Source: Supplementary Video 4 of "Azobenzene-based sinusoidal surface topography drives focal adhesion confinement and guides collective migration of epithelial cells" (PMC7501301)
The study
The authors use light to inscribe smooth, wave-like ridges on thin films of an azobenzene-containing glass, coat them with collagen I, grow MDCK II (dog kidney) epithelial cells on them, and study how surface topography relates to collective cell migration.

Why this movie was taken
It is the in vitro wound healing experiment. A PDMS slice (stencil) was peeled off to expose free surface next to the cell sheet, and the samples were kept about 1 h in the incubator before filming. Phase contrast, no fluorescent marker; cells appear to be untreated wild type. Three stacked panels, with the cell sheet at left and free surface at right at the start: top, 1 µm-period pattern running horizontally, orthogonal to the wound edge; middle, the same pattern running vertically, parallel to the edge; bottom, flat control. Double arrows in the opening frame show the pattern direction. Images every 20 min for about six days; the printed clock reads 143:00 hours in the last frame. No scale bar is visible.

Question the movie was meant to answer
How do the sheet and its edge behave over time on each of the three surfaces, and does the direction of the pattern matter?

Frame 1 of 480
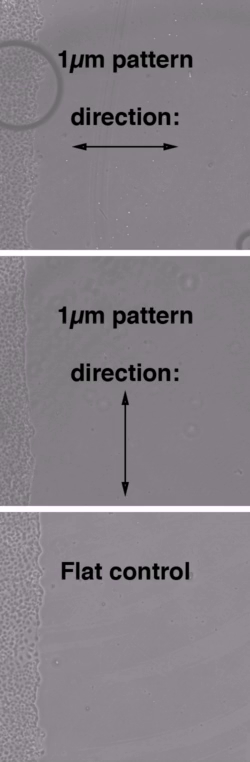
Each panel holds a sheet of MDCK II kidney epithelium that has just gained a free edge. The cells are joined by E-cadherin junctions coupled to actin and grip the collagen I coating through integrins. In other MDCK work, removing a barrier is enough to start migration without killing cells: edge cells lose contact inhibition on one side, extend Rac-driven lamellipodia and pull on followers through their junctions, while followers crawl with cryptic lamellipodia and divide as crowding eases. Some edge cells become leaders of multicellular fingers, restrained laterally by contractile actin cables.

The experiment asks whether 1 µm ridges bias this machinery. Ridges could align focal adhesions and stress fibres, so those running orthogonal to the edge might favour outward advance and those parallel to it might divert movement along the edge; the flat film shows the sheet's own behaviour.

At this point, about an hour after the stencil was peeled off, all three sheets are confluent and tightly packed behind nearly straight margins that still follow the stencil. The edges are only slightly scalloped, with no fingers and no cells on the open surface. Any early lamellipodia are too fine to judge here, so the three sheets start in closely similar states.

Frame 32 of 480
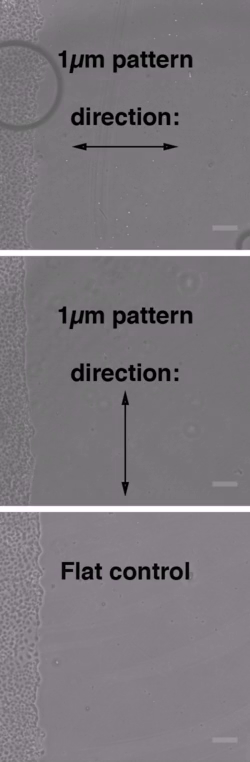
None of the three epithelia visibly changed: each margin keeps the same scallops, no cell has entered the free surface, and the loosely packed patch at the flat control's edge keeps its arrangement. This should not be read as a lag in the wound response. Living MDCK sheets jostle, divide and shift their edges within a few 20-minute intervals, so about ten hours without any rearrangement is implausible. The opening image is most likely being held behind the titles. The numbers agree: 143 h at 20 min per image needs about 430 frames, leaving roughly 50 of the 480 for such a hold.

The sheets are therefore probably still about an hour past stencil removal, and nothing can yet be said about leader cells, migration speed or ridge guidance. A scale bar is now fading in, without a readable length, so elapsed time should be taken from the printed clock once it appears.

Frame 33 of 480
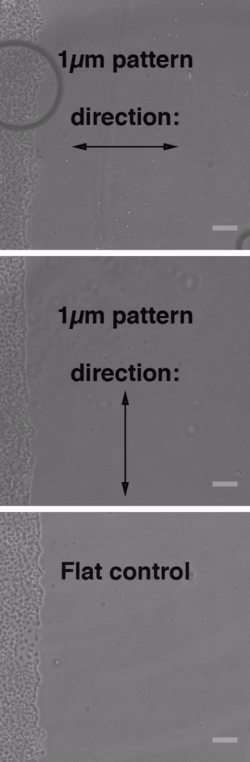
None of the three epithelia changed: the margins on the orthogonal ridges, the parallel ridges and the flat film keep the same outline, and no cell has moved onto the bare collagen. The slight shift in background tone over the flat film's cell-free surface comes from the video and does not mark cells or secreted material arriving there.

A single 20-minute step could by itself hide a slow start, since MDCK edges in other work often advance only several micrometres in that time. But the sheets' interiors are also unaltered and the titles are still up, so this is most likely still the held opening image. The sheets therefore remain at their starting state, and this interval says nothing yet about leader cells or ridge guidance.

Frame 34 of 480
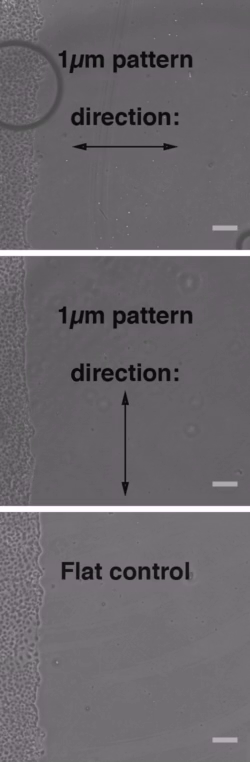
None of the three epithelia visibly changed: the margins on the orthogonal ridges, the parallel ridges and the flat film keep their scallops, the packed cells behind them keep their arrangement, and the collagen-coated surface ahead stays free of cells. The cell-free surface beside the parallel ridges looks marginally darker, but this is an even shift in image tone with the same specks in place, so it does not show cells spreading or matrix being laid down.

With the titles still up and no clock printed, this still fits a held opening image, with the sheets probably about an hour past stencil removal. The interval therefore neither supports nor weakens any effect of ridge direction. The first informative sign will be edge cells reshaping the margin or cells shifting within the sheet.

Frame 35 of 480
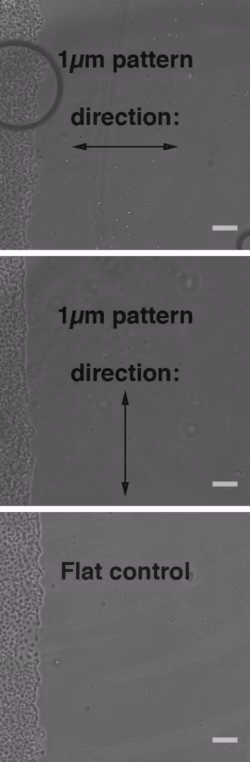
None of the three epithelia visibly changed: the margins on the orthogonal ridges, the parallel ridges and the flat film keep the same scallops, the cells behind them keep their packing, and no cell has moved onto the bare collagen. The cell-free surface beside the parallel ridges darkens slightly again, but evenly and with every speck in place, so this is image tone and not spreading cells or deposited matrix.

The titles remain and no clock is printed, so the sheets are most likely still shown in the held opening image, about an hour after stencil removal. This stillness therefore tells us nothing about whether edge cells have begun to polarise toward the free surface, or whether the ridges influence them.

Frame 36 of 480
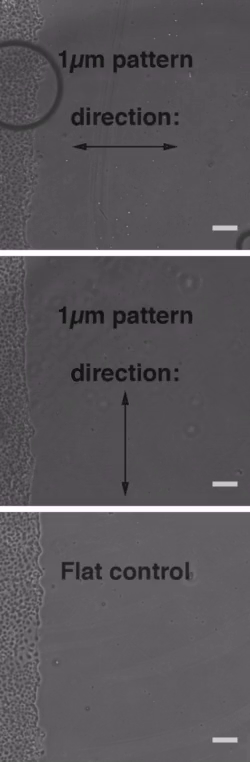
None of the three epithelia visibly changed: the margins on the orthogonal ridges, the parallel ridges and the flat film keep their scallops, the loosely packed patch at the flat control's edge keeps its arrangement, and the collagen-coated surface ahead stays free of cells. The slight further darkening beside the parallel ridges is again an even change in image tone, with the same specks in place, so it shows neither cells spreading nor matrix being deposited.

The titles are still up and no clock is printed, so the sheets are most likely still shown in the held opening image, about an hour after the stencil was peeled off. The interval therefore says nothing about whether edge cells have begun to extend lamellipodia, or whether ridge direction affects them.

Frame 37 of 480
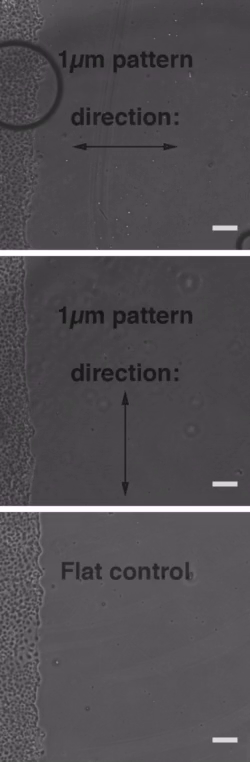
None of the three epithelia visibly changed: the margins on the orthogonal ridges, the parallel ridges and the flat film keep the same scallops, the cells behind them hold their packing, and no cell has crossed onto the bare collagen. The cell-free surface beside the parallel ridges is darker again, but evenly and with every speck in place, so this is image tone and not spreading cells or deposited matrix.

With the titles still up and no clock printed, the sheets are most likely still shown in the held opening image, about an hour after stencil removal. The stillness therefore does not mean that the cells are quiescent, and it gives no evidence for or against an effect of ridge direction.

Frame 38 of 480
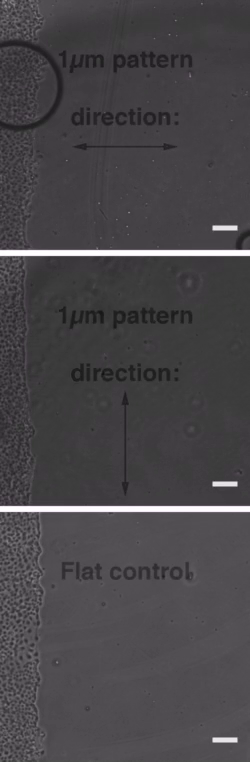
None of the three epithelia visibly changed: the margins on the orthogonal ridges, the parallel ridges and the flat film keep their scallops, the loosely packed patch at the flat control's edge is intact, and no cell has moved onto the bare collagen. The cell-free surfaces of all three films dim together with the titles while every speck stays in place, so this is most likely a pale title layer clearing from the held opening image and not anything the cells are doing.

The sheets are therefore probably still shown about an hour after stencil removal. This interval gives no measure of edge-cell protrusion or sheet advance, and no evidence on ridge guidance.

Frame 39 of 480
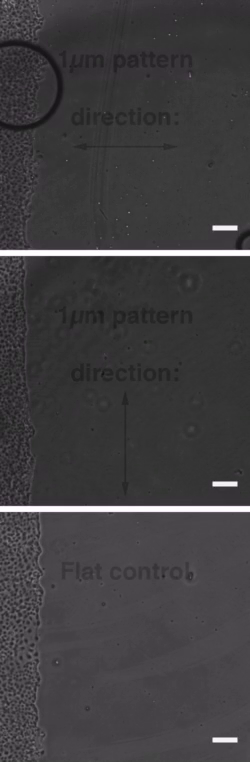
None of the three epithelia visibly changed: the margins on the orthogonal ridges, the parallel ridges and the flat film keep the same scallops, the cells behind them keep their packing, and the collagen-coated surface ahead remains free of cells. The cell-free areas and the titles dim together while every speck stays in place and the cells gain contrast, which fits the title layer clearing and argues against any spreading of cells or deposition of matrix.

The sheets are therefore most likely still shown about an hour after stencil removal, and no biological time can be assigned to this interval. Whether edge cells have begun to polarise toward the free surface, and whether the ridges steer them, remains untested until the margins or the cells within the sheets start to move.

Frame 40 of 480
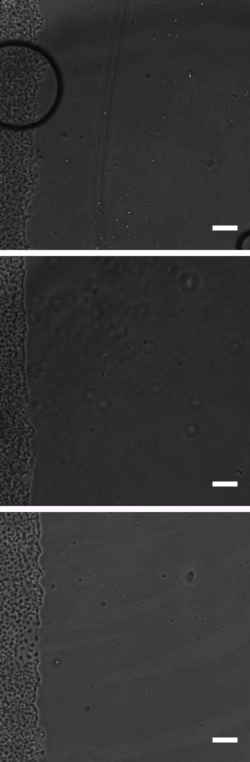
None of the three epithelia visibly changed: the margins on the orthogonal ridges, the parallel ridges and the flat film keep their scallops, and the cells behind them keep their packing. The titles have now cleared, and the collagen-coated surface they covered is free of cells on all three substrates. Any cells that appear there later must therefore come from the sheet, enter from outside the field or settle from the medium.

No clock is printed yet, so the cells are probably still about an hour past stencil removal. This serves as the unobstructed baseline: three compact sheets with no fingers, in which neither leader-cell formation nor ridge guidance can yet be seen.

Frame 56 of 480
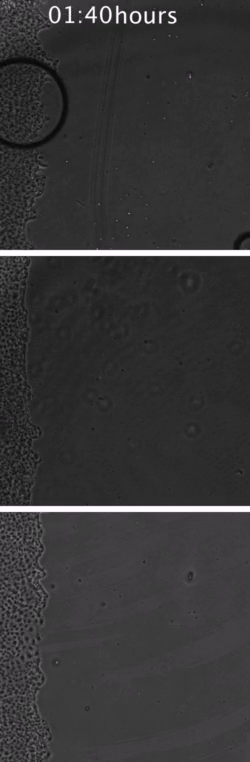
The epithelia have begun their wound response: edge cells on all three surfaces are pushing onto the bare collagen. The clock starts at 00:00 with the opening arrangement still in place, confirming that the earlier stillness was a held image. By 01:40, about 2 h 40 min after stencil removal, the margin on the orthogonal ridges has gained about one cell diameter on average and two or three at its lobes, against roughly half a cell diameter on the other two surfaces.

The orthogonal edge is the most ragged, with several short lobes. The edge parallel to the ridges moves more evenly apart from a small bump, and the flat control bulges most at its lower end. Such unevenness suggests that some edge cells are gaining traction before their neighbours, probably through integrin-anchored lamellipodia too fine to see here. The cells stay joined, and none escapes alone.

These lobes are not yet clear leader-led fingers, and an early lead in one field could come from local density or edge shape as easily as from ridge direction.

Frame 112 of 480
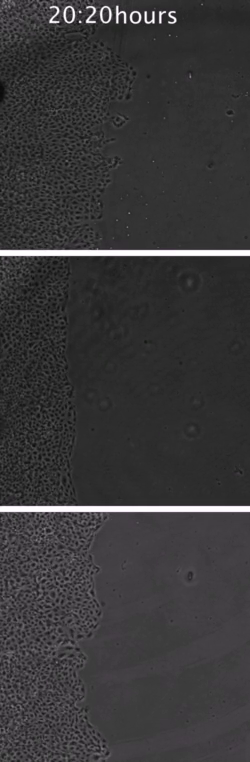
All three epithelia have now advanced as joined sheets, with followers keeping up so that no gap opens behind the margin. Part of the new area probably comes from cell spreading, since cells near the edge on the flat and parallel surfaces look larger and looser. Division probably contributes too, but cannot be counted here.

The sheet on orthogonal ridges has gone furthest, about 13 cell diameters and nearly twice as far as the one facing parallel ridges (about 7), with the flat control in between (8-9). It put out several multicellular lobes by 8-11 h. The parallel-ridge margin straightened as it moved, whereas the flat margin kept broad bulges and notches. This fits ridges guiding adhesions and traction outward or along the edge, with a contractile actin cable possibly smoothing the latter, though one field each is weak evidence. In corneal epithelium on grooved silk, sheets also moved less efficiently across the grooves (PMC3504005).

All three fronts slow after about 15 h. The orthogonal sheet does so near scratch-like lines on the substrate, but a slowing shared by all three needs no local obstacle. Small clusters push beyond its margin there.

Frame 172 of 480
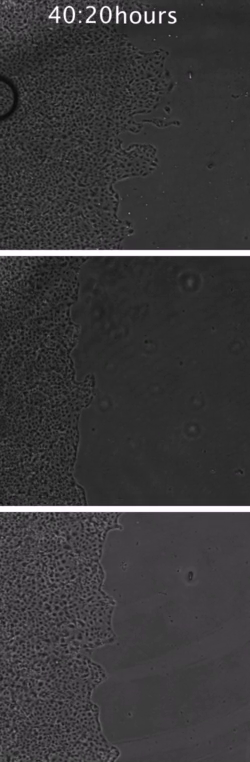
The sheets are all losing speed, and only the one on orthogonal ridges keeps invading, now by fingers. Its mean advance falls from nearly half a cell diameter per hour to about a sixth, while two broad multicellular fingers and a thin strand between them project along the ridge axis. The strand arose when a small outlying cluster rejoined the edge by about 24 h and elongated outward by 27 h. Finger tips kept advancing, while the notch below the lower finger became a smooth arc and nearly stalled from about 30 h. That contrast fits leader traction at the tips, probably aligned by the ridges, with a contractile actin cable restraining the notch. The scratch-like lines now lie well behind the margin.

The parallel-ridge and flat sheets gained only about two cell diameters each and nearly stopped after 30 h. The first developed shallow scallops and one small protrusion, the second rounded lobes between slower notches. Cell spacing near their edges looks much as it did at 20 h, so the slowing comes with no visible loss or build-up of cells there. Ridge direction seems to shape the edge, while parallel ridges slow outward advance little compared with the flat film; one field each limits both points.

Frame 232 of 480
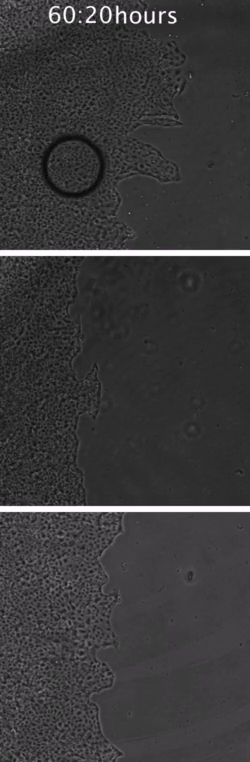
The sheets' outgrowths are now following the ridge axis on both patterned surfaces. On the orthogonal ridges, the lower finger tapers and extends outward, fastest before about 50 h, while the strand becomes straighter and joins the tissue at its base as followers fill the neighbouring bay. The upper finger gains less, and the smooth arc below the lower finger barely moves.

On the parallel ridges, the small protrusion advances little but spreads sideways, growing a point along the edge in one direction from about 50 h and a shorter one in the other from about 53 h. A slender cell or small group also lies lengthwise along the scallop above it from about 44 h. The rest of that margin is almost static. The flat sheet deepens its lobes and notches with no shared direction, and gains as little as the parallel one, less than a cell diameter on average.

This strengthens the case that ridges steer protrusion, probably by aligning focal adhesions and actin bundles, so cells crawl along the ridges more readily than across them. One field each remains a limit. The dark ring drifting across the orthogonal sheet is probably a bubble, not an MDCK fluid dome, because it glides over the cells.

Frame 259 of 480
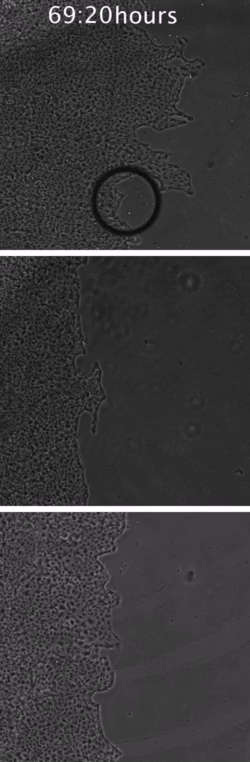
The sheet on orthogonal ridges is consolidating its outgrowths: followers fill the bay between the upper finger and the thin strand, joining them into one broad front with a pointed tip at each end, a concave margin between and only a narrow slit left beside the strand. Among the upper finger's leading cells a bare gap opens at about 63 h and persists, while its tip branches and pushes outward, now slightly faster than the lower finger. Leaders there are probably spreading apart faster than followers arrive. The margin below the lower finger, seen through the drifting ring, stays put beside fixed specks. This fits tips pulling along the ridges while followers migrate in, probably helped by division, and a contractile cable may hold the concave edges.

On the parallel ridges, the protrusion extends one arm farther along the margin, leaving bare surface between arm and sheet, while the opposite point barely grows. This again suggests easier crawling along ridges than across them. The flat sheet gains little ground and partly fills a central notch, while its lower notch persists.

The ring slides over undisturbed cells, supporting a bubble.

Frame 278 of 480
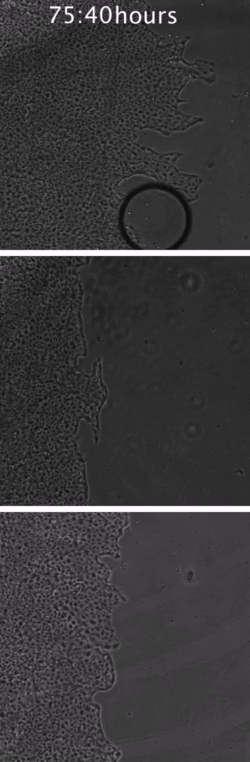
The sheet on orthogonal ridges keeps elongating outward along the ridge axis. Both tips of its upper front and the lower finger advance steadily, by about one or two cell diameters in six hours. The uppermost leading cells stretch further into thin, branched strands with bare gaps between them. Leaders there are probably still pulling ahead faster than followers can fill in. Elsewhere followers keep up: they close the slit beside the old strand and fill the notch on the lower finger's upper side, widening it, while the base of the bay between the fingers and the arc below stay put. As the ring drifts off, it uncovers this arc unchanged, consistent with a contractile cable holding it and with the ring being a bubble.

On the parallel ridges, both arms of the protrusion now lengthen and sharpen along the margin, including the one that had barely grown, while outward gain is slight. That strengthens the case for contact guidance over a single wandering leader. The flat edge is nearly static, apart from one small pointed outgrowth.

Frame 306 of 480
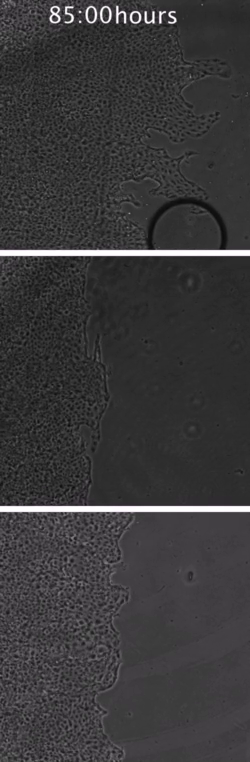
The sheet on orthogonal ridges keeps extending along the ridge axis while its concave edges hold. Both tips of the upper front gain two to three cell diameters, and the uppermost strands gather into one slender finger beside a smooth arc. The lower finger's side horn sharpens outward and its tip narrows, but the margin between them barely advances. This fits tip traction aligned by the ridges, with contractile cables possibly bracing the arcs. Beneath the lower finger, a thin strand from the main sheet lengthens outward after about 80 h, so that margin is no longer uniformly static.

On the parallel ridges, the protrusion gains almost nothing outward. Its upper arm lengthens along the margin as fine points, while the lower arm appears to meet the sheet, leaving a bare pocket. As followers fill in beside the arms, the margin as a whole gains about a cell diameter, slightly more than the flat one. Continued sideways growth strengthens contact guidance as the explanation.

The flat sheet's pointed outgrowth rounds into a lobe and its central notch fills; the lower notch persists. Without ridges, protrusions there are not maintained along one axis.

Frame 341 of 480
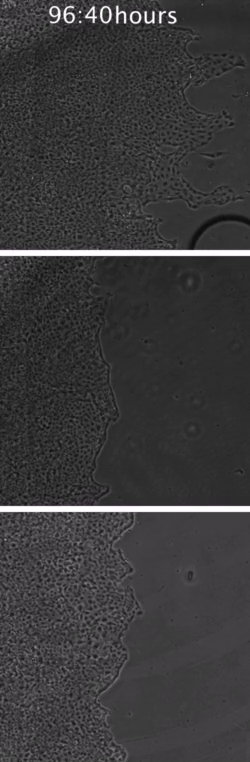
The sheet on orthogonal ridges is turning its finger bases into continuous epithelium while their tips keep moving outward. The lower finger gains most, catching up with the uppermost one. Behind it, followers narrow the bay to the upper front and bridge it by about 94:40, trapping a slit that is still shrinking. On its other side, the thin strand meets the finger's base around 91-93 h, leaving only a tiny round gap. Crawling from both sides probably drives these closures, perhaps with an actin purse-string at the end. The lower arc, stalled for days, now advances, so any cable there only delayed it.

The side horn thins and breaks free by 96:40 as a spindle-shaped cell or small group along the ridge axis, suggesting that its traction outpaced its junctions.

On the parallel ridges, cells fill the pockets behind both arms by about 91 h and the margin moves forward smoothly: sideways guidance can still end in outward gain. The flat sheet changes little, forming small points while its lower notch persists.

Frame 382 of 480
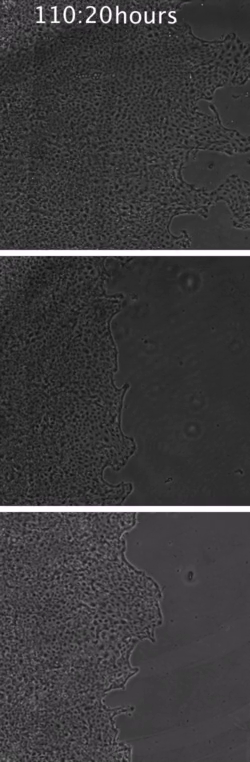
The sheet on orthogonal ridges is turning invasion into broad epithelium. Its upper front grows out of the field by about 103 h; the lower finger's tip pauses until about 101 h, then leaves too, so tip speed can no longer be measured. Behind it, the finger's neck thins, then thickens as followers enter, and its outer part fans out. The trapped slit closes. The deep bay between fingers barely moves against a fixed speck, whereas the lower bay fills until about 103 h, leaving one smooth, static pocket. Filling is therefore local, perhaps where contractile cables yield to follower traction. The spindle that I said broke free reattaches by about 99 h and is absorbed, so its separation was temporary.

On the parallel ridges, the margin gains two to three cell diameters and becomes stepped. A central point turns along the ridges and a new pocket forms near its lower end, but a narrow tip near the top pushes outward across the ridges from about 106 h, so guidance is a bias.

The flat sheet pushes out one broad, rounded lobe, and a thin strand projects from the lower lip of its persistent notch. It and the parallel sheet have by now advanced equally far, about 16 cell diameters. Ridges seem to set the direction of protrusion more than the capacity for it.

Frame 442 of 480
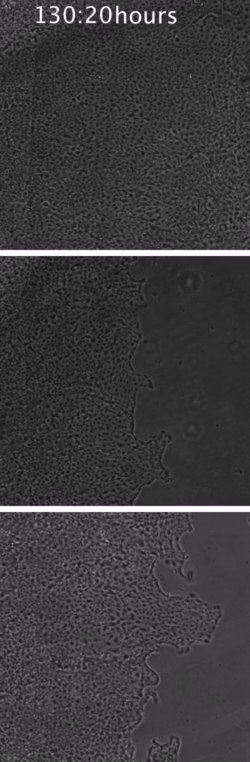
The sheet on orthogonal ridges has closed its bays and become almost continuous epithelium across the field. The deep bay, nearly fixed before, is bridged across its mouth at about 117 h, pinched in two by 120 h and gone by about 122-123 h, when the lower one closes too. Its long stall was therefore temporary: any cable there delayed followers without stopping them. With only an upper corner gap left, the field no longer measures this sheet's migration.

On the parallel ridges, followers fill the lower pocket by about 116 h and the margin gains about four cell diameters. Points along the edge persist, but a lower lobe now pushes outward, so ridges bias this front without confining it.

The flat sheet now invades vigorously, by six to seven cell diameters: its rounded lobe becomes a broad multicellular finger that advances steadily. A second outgrowth enters from above and curves toward it, narrowing the bay between, and another appears below; the stubborn lower notch largely fills. Fingers thus need no ridges, though here they spread in several directions. Proliferation probably supplies followers, but divisions cannot be counted.

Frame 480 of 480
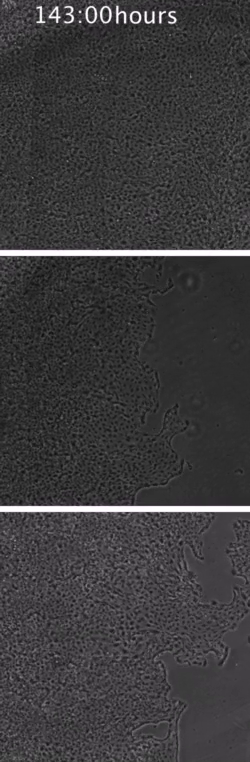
The flat sheet is turning separate outgrowths into continuous epithelium. Its upper outgrowth and broad finger meet across the inner bay by about 138-141 h, while elongated cells line the bare gap that remains. The lower outgrowth joins the main margin by about 141 h, trapping a hole that then shrinks. Crawling from the edges probably drives both closures, perhaps with purse-string help. The finger reaches the field's edge, and cells enter from beyond it, their origin unseen.

On the parallel ridges, the margin gains two to three cell diameters. The lower lobe sends a narrow arm along the ridges from about 136 h, enclosing a bay that followers narrow: the sideways-then-fill pattern again. Near the top, however, a slender multicellular strand grows outward across the ridges by four to five cell diameters, its tip turning along them only at the end, so guidance can be overridden.

The orthogonal sheet is confluent, its corner gap closed by about 133 h.

Over six days, orthogonal ridges gave by far the fastest coverage. Parallel and flat sheets advanced alike until about 110 h, and the flat one then drew ahead, to about 27 cell diameters against 22. This fits contact guidance steering leader traction, though one field each cannot exclude differences in initial density or edge shape, and some late flat cover came from cells entering the field.

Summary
An MDCK sheet advances as one tissue: edge cells grip collagen through integrins and pull, junctions transmit the pull, and followers, probably supplied partly by division, fill in behind. The clock starts about 1 h after stencil removal, and all three margins had moved by 01:40. By 20 h the sheet on orthogonal ridges had gone nearly twice as far as the one on parallel ridges. All three then slowed sharply, to a minimum at about 30-60 h, and later sped up again. From about 24-40 h the orthogonal sheet invaded by multicellular fingers along the ridge axis, while concave margins between them stalled. Its front left the field by about 103 h, and its deep bay closed by about 122 h. On parallel ridges the margin first advanced smoothly; from about 50 h a protrusion grew arms along the edge, and followers filled the pockets behind by about 91 h. The flat sheet kept rounded lobes and notches, then sent out a broad finger after about 110 h, and outgrowths merged at 138-141 h. Leader traction and contractile edge cables are inferred, since neither was labelled.

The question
The movie answers this partly. Edge behaviour clearly differs: tips extend outward on orthogonal ridges, arms extend mostly along the margin on parallel ridges, and lobes lack a shared axis on the flat film. Frame 278 (75:40) shows this best: the orthogonal front has advanced roughly twice as far as the others, about 24 cell diameters against 10-11 on parallel ridges and 12 on flat. Parallel ridges hardly slowed the sheet compared with flat: the two were level at 110 h (about 16 each), and flat led only later (27 against 22 at the end), helped by cells entering the field. So ridges along the direction of advance speed it up, while ridges along the edge mainly redirect protrusions, and late strands and lobes crossed them. A companion movie of the study, with a control antibody, also shows the orthogonal front ahead of flat. However, each surface here has one field, starting density may differ, and fronts leaving the field prevent late speed comparison. The mechanism is untested.

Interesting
1. Concave margins on orthogonal ridges stayed nearly fixed for days, then closed (frames 172-442). A contractile cable, or weak traction across ridges, may have held them until followers accumulated. The stall is clear; its cause is a guess. Image actin and myosin live, cut the edge with a laser, or inhibit Rho kinase.

2. On parallel ridges, arms grew along the margin, enclosed bare pockets, and followers filled them (frames 232-341, again by 442). Sideways guidance may thus be converted into outward gain, which could explain why this sheet kept pace with the flat one until 110 h. I am fairly sure of the sequence, less of its importance. Track cells across many fields, and vary ridge period and depth.

3. All three sheets slowed together and later sped up. Parallel and flat margins crept at about one cell diameter per day at 30-60 h, then reached about five and nine per day by the end (frames 172-480). A shared cause such as growing cell numbers, deposited matrix or changes in the medium seems likelier than the ridges; cells entering from outside the field added to the late flat advance. The timing is clear, the cause uncertain. Block division with mitomycin C, count labelled nuclei, and film wider fields.

